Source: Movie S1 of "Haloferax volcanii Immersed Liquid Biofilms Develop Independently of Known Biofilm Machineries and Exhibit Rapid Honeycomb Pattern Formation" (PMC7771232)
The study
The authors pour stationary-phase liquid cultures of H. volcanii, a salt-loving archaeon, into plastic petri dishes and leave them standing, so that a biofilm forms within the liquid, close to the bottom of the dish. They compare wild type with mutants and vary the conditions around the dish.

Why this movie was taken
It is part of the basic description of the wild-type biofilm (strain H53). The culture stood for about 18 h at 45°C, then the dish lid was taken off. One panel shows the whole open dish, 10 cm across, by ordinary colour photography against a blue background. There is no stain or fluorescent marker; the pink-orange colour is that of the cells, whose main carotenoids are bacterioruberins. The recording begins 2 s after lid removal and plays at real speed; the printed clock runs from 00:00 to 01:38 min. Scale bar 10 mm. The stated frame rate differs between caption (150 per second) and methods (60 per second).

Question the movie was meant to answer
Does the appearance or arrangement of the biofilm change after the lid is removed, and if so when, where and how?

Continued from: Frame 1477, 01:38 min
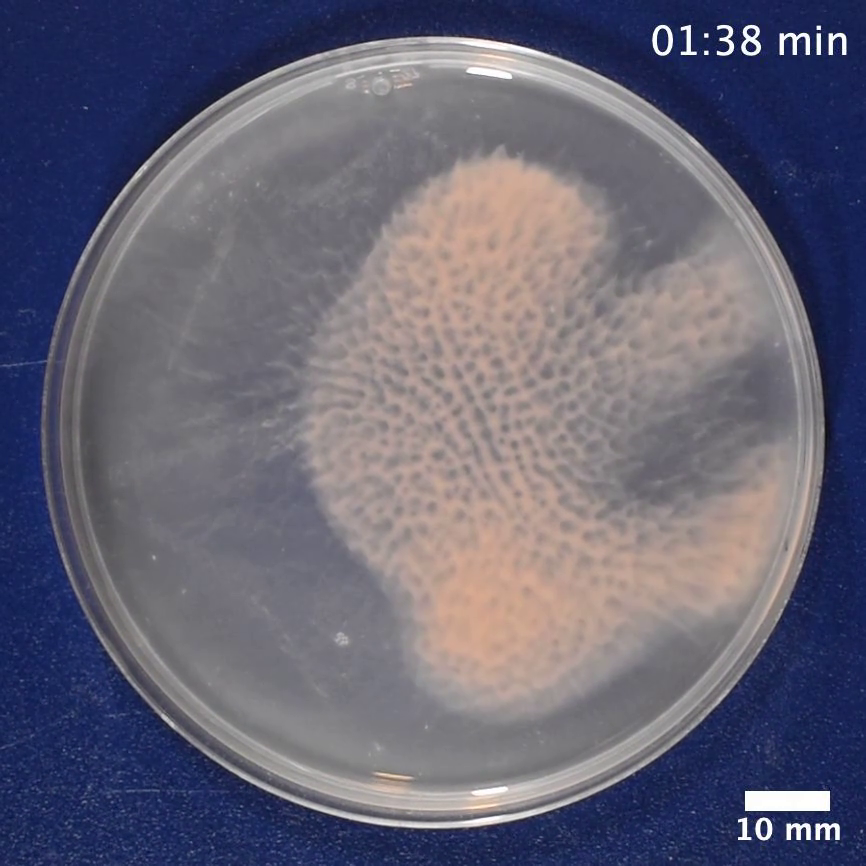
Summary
*Haloferax volcanii* cells had gathered during standing into a loose, uneven biofilm: two dense lobes, a thinner veil, two arms reaching the side wall, and sparse wisps. Bacterioruberin pigment let cell density be followed from above. After opening, the layout held without visible change for nearly 20 s. From about 00:19-00:22, cells cleared from spots roughly 1 mm wide and collected in walls between them, first where cells were thin. By 00:31 some 900 clearings about 2 mm apart covered most of the biofilm, with long furrows in the veil. Walls sharpened until about 00:36, and patterning later spread toward the side wall. From about 00:48, cells refilled many clearings, walls frayed and streaks pointing away from the dish centre developed, while finer, mostly new clearings appeared in the hooked lobe by 01:26. A blurred pattern remained at 01:38. The change is too fast for growth or for swimming at about 2 µm/s (PMC13464002). Evaporation or cooling probably made surface brine sink and push cells aside, with return flow later lifting and mixing them, but no flow was measured.

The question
Yes. The movie answers clearly when, where and how the arrangement changes after lid removal. The smooth biofilm persists from 00:00 to 00:14. Faint clearings appear at about 00:19-00:21 (21-23 s after opening) in the sparse half and the gap between the arms, and in the hooked lobe by 00:22. The 00:31 frame shows the honeycomb across dense and sparse regions, except near the side wall, where it arrives later. Frames 01:26 and 01:38 show it partly dispersed and partly replaced within nearly the same broad outline. A second dish filmed in the same study passes through the same sequence, and honeycombs after lid removal are also reported for other strains of this species (PMC11985538). The movie answers cause only partly: without a lid-on control it cannot prove that opening triggered the change or separate humidity, temperature, gas exchange and handling.

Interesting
First, sparse wisps begin to form a net before the dense lobes pattern. Cells may simply trace liquid flow, with fewer cells easier to clear. Fairly confident about the observation, moderately about the meaning. Test killed cells, archaella or pilus mutants and inert beads, opening dishes into humid or dry air at matched temperature.

Second, from about 01:00 margins and wall remnants form fringes that mostly point away from the dish centre, in the hooked lobe, gap, arms and sparse half, and again in the second dish; the lobe away from the hook hardly shows them. The authors' caption for that dish describes the structures extending outward and upward and seeming to dissipate close to the air-liquid interface. A camera above the centre would make rising sheets of cells appear to lean outward; outward flow near the surface is an alternative or addition. Confident about the fringes, moderately about lifting. Test with side-view imaging and particle tracking.

Third, the first clearings tend to run along streaks already present before opening, an alignment lost later in the hooked lobe, and the veil's furrows outlast most round clearings. Older structure probably steered the flow. Confident about persistence, moderately about alignment, unsure about cause. Gently mix or shear cultures before opening, then compare furrow direction with the starting streaks.

